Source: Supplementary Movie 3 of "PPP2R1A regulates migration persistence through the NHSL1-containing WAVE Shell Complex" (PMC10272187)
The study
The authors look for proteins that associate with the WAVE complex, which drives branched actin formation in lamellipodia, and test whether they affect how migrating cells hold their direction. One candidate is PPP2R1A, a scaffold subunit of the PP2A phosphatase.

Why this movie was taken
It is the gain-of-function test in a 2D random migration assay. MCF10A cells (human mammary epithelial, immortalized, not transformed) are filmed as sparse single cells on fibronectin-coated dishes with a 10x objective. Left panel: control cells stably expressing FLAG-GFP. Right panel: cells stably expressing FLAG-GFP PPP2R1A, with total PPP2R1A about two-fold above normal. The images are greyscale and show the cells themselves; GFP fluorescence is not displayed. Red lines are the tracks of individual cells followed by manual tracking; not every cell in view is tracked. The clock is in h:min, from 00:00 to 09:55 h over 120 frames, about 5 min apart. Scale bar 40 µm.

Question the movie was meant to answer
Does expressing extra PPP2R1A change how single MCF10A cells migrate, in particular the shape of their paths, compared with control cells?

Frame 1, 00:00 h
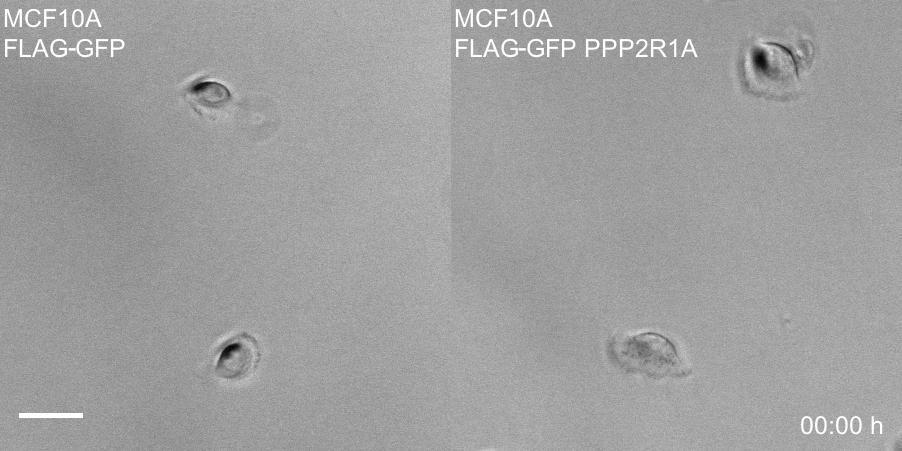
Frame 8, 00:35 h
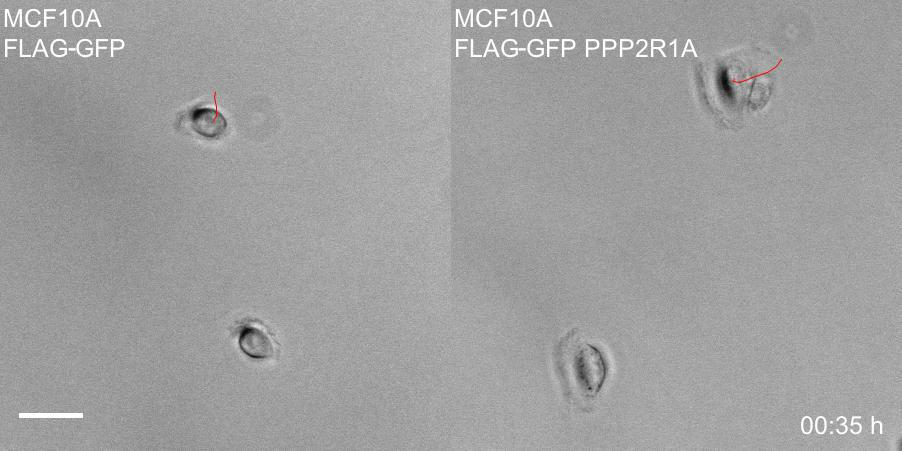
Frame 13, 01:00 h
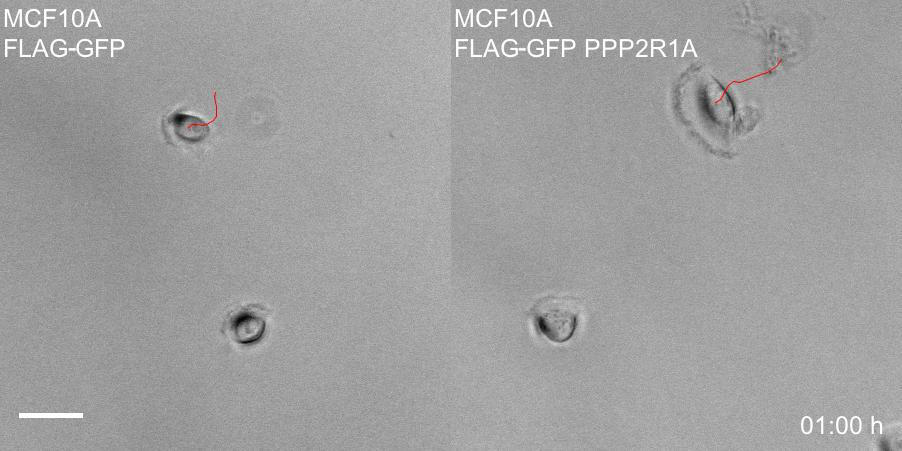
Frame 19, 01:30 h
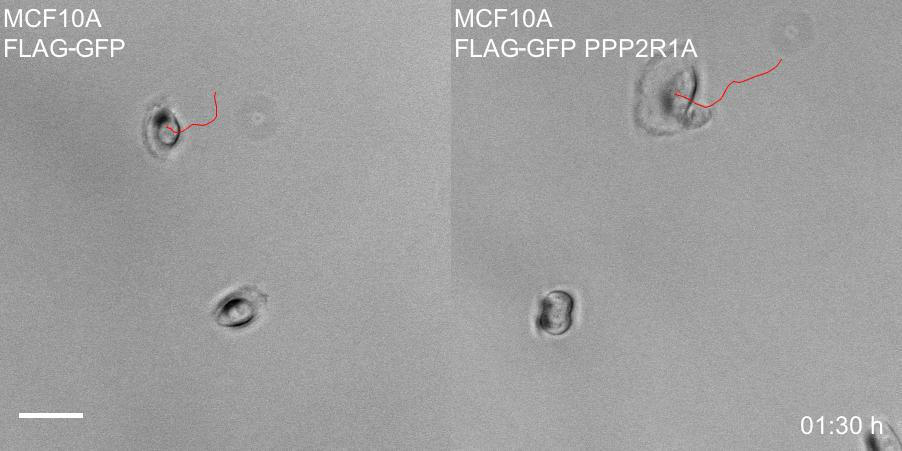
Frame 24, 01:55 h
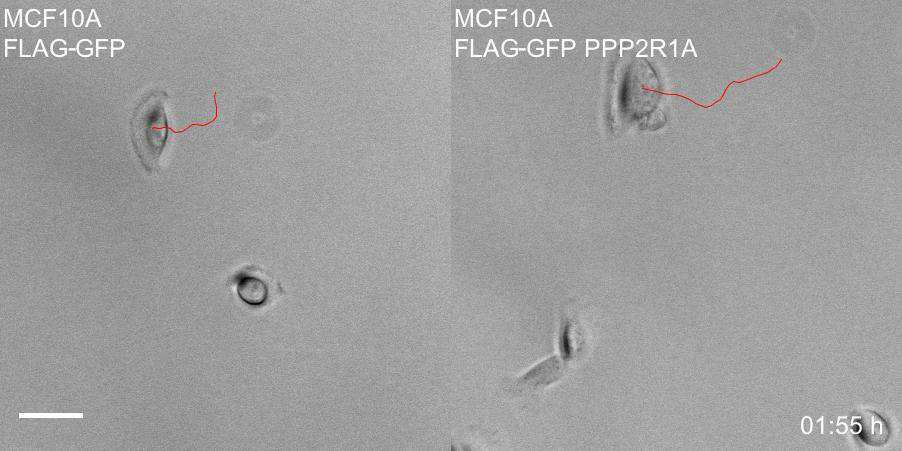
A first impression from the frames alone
The straightest PPP2R1A track belongs to a cell with a second body attached, which may fix its rear. Frames: a small rounded body stays on the trailing side from about 00:30 and is still attached at 04:25. The lamellipodium shrinks and is rebuilt opposite it. By 03:05-03:20 the body sits mostly on the lower rear, and the next turn (03:35-03:55) runs roughly away from it. Established: cell-cell contact can suppress Rac protrusion locally and pulling on cadherins can direct protrusion to the opposite side. Inference: an adherent neighbour, cytoplast or dying cell could act as a rear mark, so this cell's persistence may partly reflect contact rather than PPP2R1A. This would be a confound in the showcase track and a possible cause of its recovered front.

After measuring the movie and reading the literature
Cell drags a small body at its rear
The straightest-moving cell in this movie drags a small round body behind it for almost five hours, but in this one cell the body tends to swing round just after the cell changes course, so it looks more like a towed passenger than something steering the cell.

What would settle the cause could not be done here: detach or label the body, or compare many cells with and without one. Everything below concerns one cell, plus one comparison cell.

The observation is real. A round granular body about 15 µm wide is stuck to the upper PPP2R1A cell, 1 of 2 tracked PPP2R1A cells, from the first frame until the cell leaves near 04:50. What the body is cannot be told.

Does it fix the rear? It lay in the rear half in 44 of 44 frames, but on average 47 degrees off the pole. For over two hours it sat about 50 degrees to the lower side while the cell ran almost exactly left.

Timing favours a passenger. Body position matches heading best 5-10 minutes earlier. A block bootstrap gave a lag in 93% of resamples and a lead in 4%; before the large turn, 98% and 0%. Simulated headings that follow the body by 10-15 minutes were recognised in at least 97% of runs, so the test can see such steering. At 15 minutes heading helps predict the body, with little in return.

Some results go the other way. At 30 minutes the body does help predict heading (R2 0.14 to 0.38), and heading barely helps predict the body. Three of five course changes were away from the body, two toward it. The largest turn was away, after the body had already moved down, as the lobe beside it collapsed. Slow steering is therefore not excluded.

In Movie 12 one untracked MCF10A cell carries a similar body. Along its net path the body starts 18 px ahead, and is 5-20 px behind from frame 9 onward. Inference: carried bodies collect at the rear because cells move past them. Four other movies, only sampled, showed no clear case.

As a confound the evidence is mixed and tiny. Net/path is 0.77 for the carrier, 0.64 for its body-free sibling, and 0.12 and 0.29 for controls. Median window straightness is 0.74 in both PPP2R1A cells, but the carrier's 15 min direction autocorrelation is higher (0.79 against 0.43). The paper's effect rests on 37 cells, with slightly higher speed as well (Supplementary Fig. 2c). No passage found says whether body-carrying cells were excluded.

Towing of cargo is known in Dictyostelium; contact inhibition of protrusion is known between live neural crest cells. What remains is a caution: the showcase cell is not a clean single cell.

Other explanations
(a) Body is a rear mark through contact inhibition or cadherin pull: about 14%. For: 44 of 44 frames in the rear half, 3 of 5 turns away, the 30 min prediction result. Against: 5-10 min lag, 50 deg steady offset, 2 of 5 turns toward it, Movie 12. A fast (10-15 min) form is disfavoured; a slow (30 min) form is not excluded.
(b) Body does not choose direction but its drag or contact stabilises polarity: about 12%. Untestable here: 1 carrier, 1 body-free PPP2R1A sibling with equal median window straightness but lower autocorrelation.
(c) Rear bulge or vacuole of the same cell: about 3%. It has its own outline (frames 30-43), though it overlaps the cell at frames 9, 25-27 and 38.
(d) Imaging or tracking artefact: under 1%. It travels with the cell while the out-of-focus ring stays fixed.

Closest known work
Nearest opened: PMC6364505 (passages): Dictyostelium cells pick up and drag attached particles, even larger than themselves. Same: towing of attached cargo by a crawling cell. Differs: amoeba, artificial cargo, chemoattractant guidance. Left as new: only a single epithelial example, body unidentified.
PMC2913244 (passages): N-cadherin contact inhibits protrusion and Rac1 at the contact and promotes them at the free edge in neural crest cells; the reader's mechanism, between live cells.
PMC8491951 (passages): MDA-MB-231 doublets mostly rotate; confluent cells are more persistent than free cells. Neighbours can alter persistence, but not shown as a fixed rear mark.
PMC10272187 (source, opened): population effect only.
PMC3877381: opening seen in search only, not opened.

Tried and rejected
First automatic tracker gave impossible path lengths from line flicker; replaced in a check. Movie 11 numbers in a check are cut by the box limits and not used; that movie's long body-free control tracks are judged by eye. Offset-predicts-turn is reported but not taken as steering, because both terms contain minus the current heading. Frames 48-58 could not be measured under the label. Lag test checked with synthetic leads and lags and a block bootstrap.

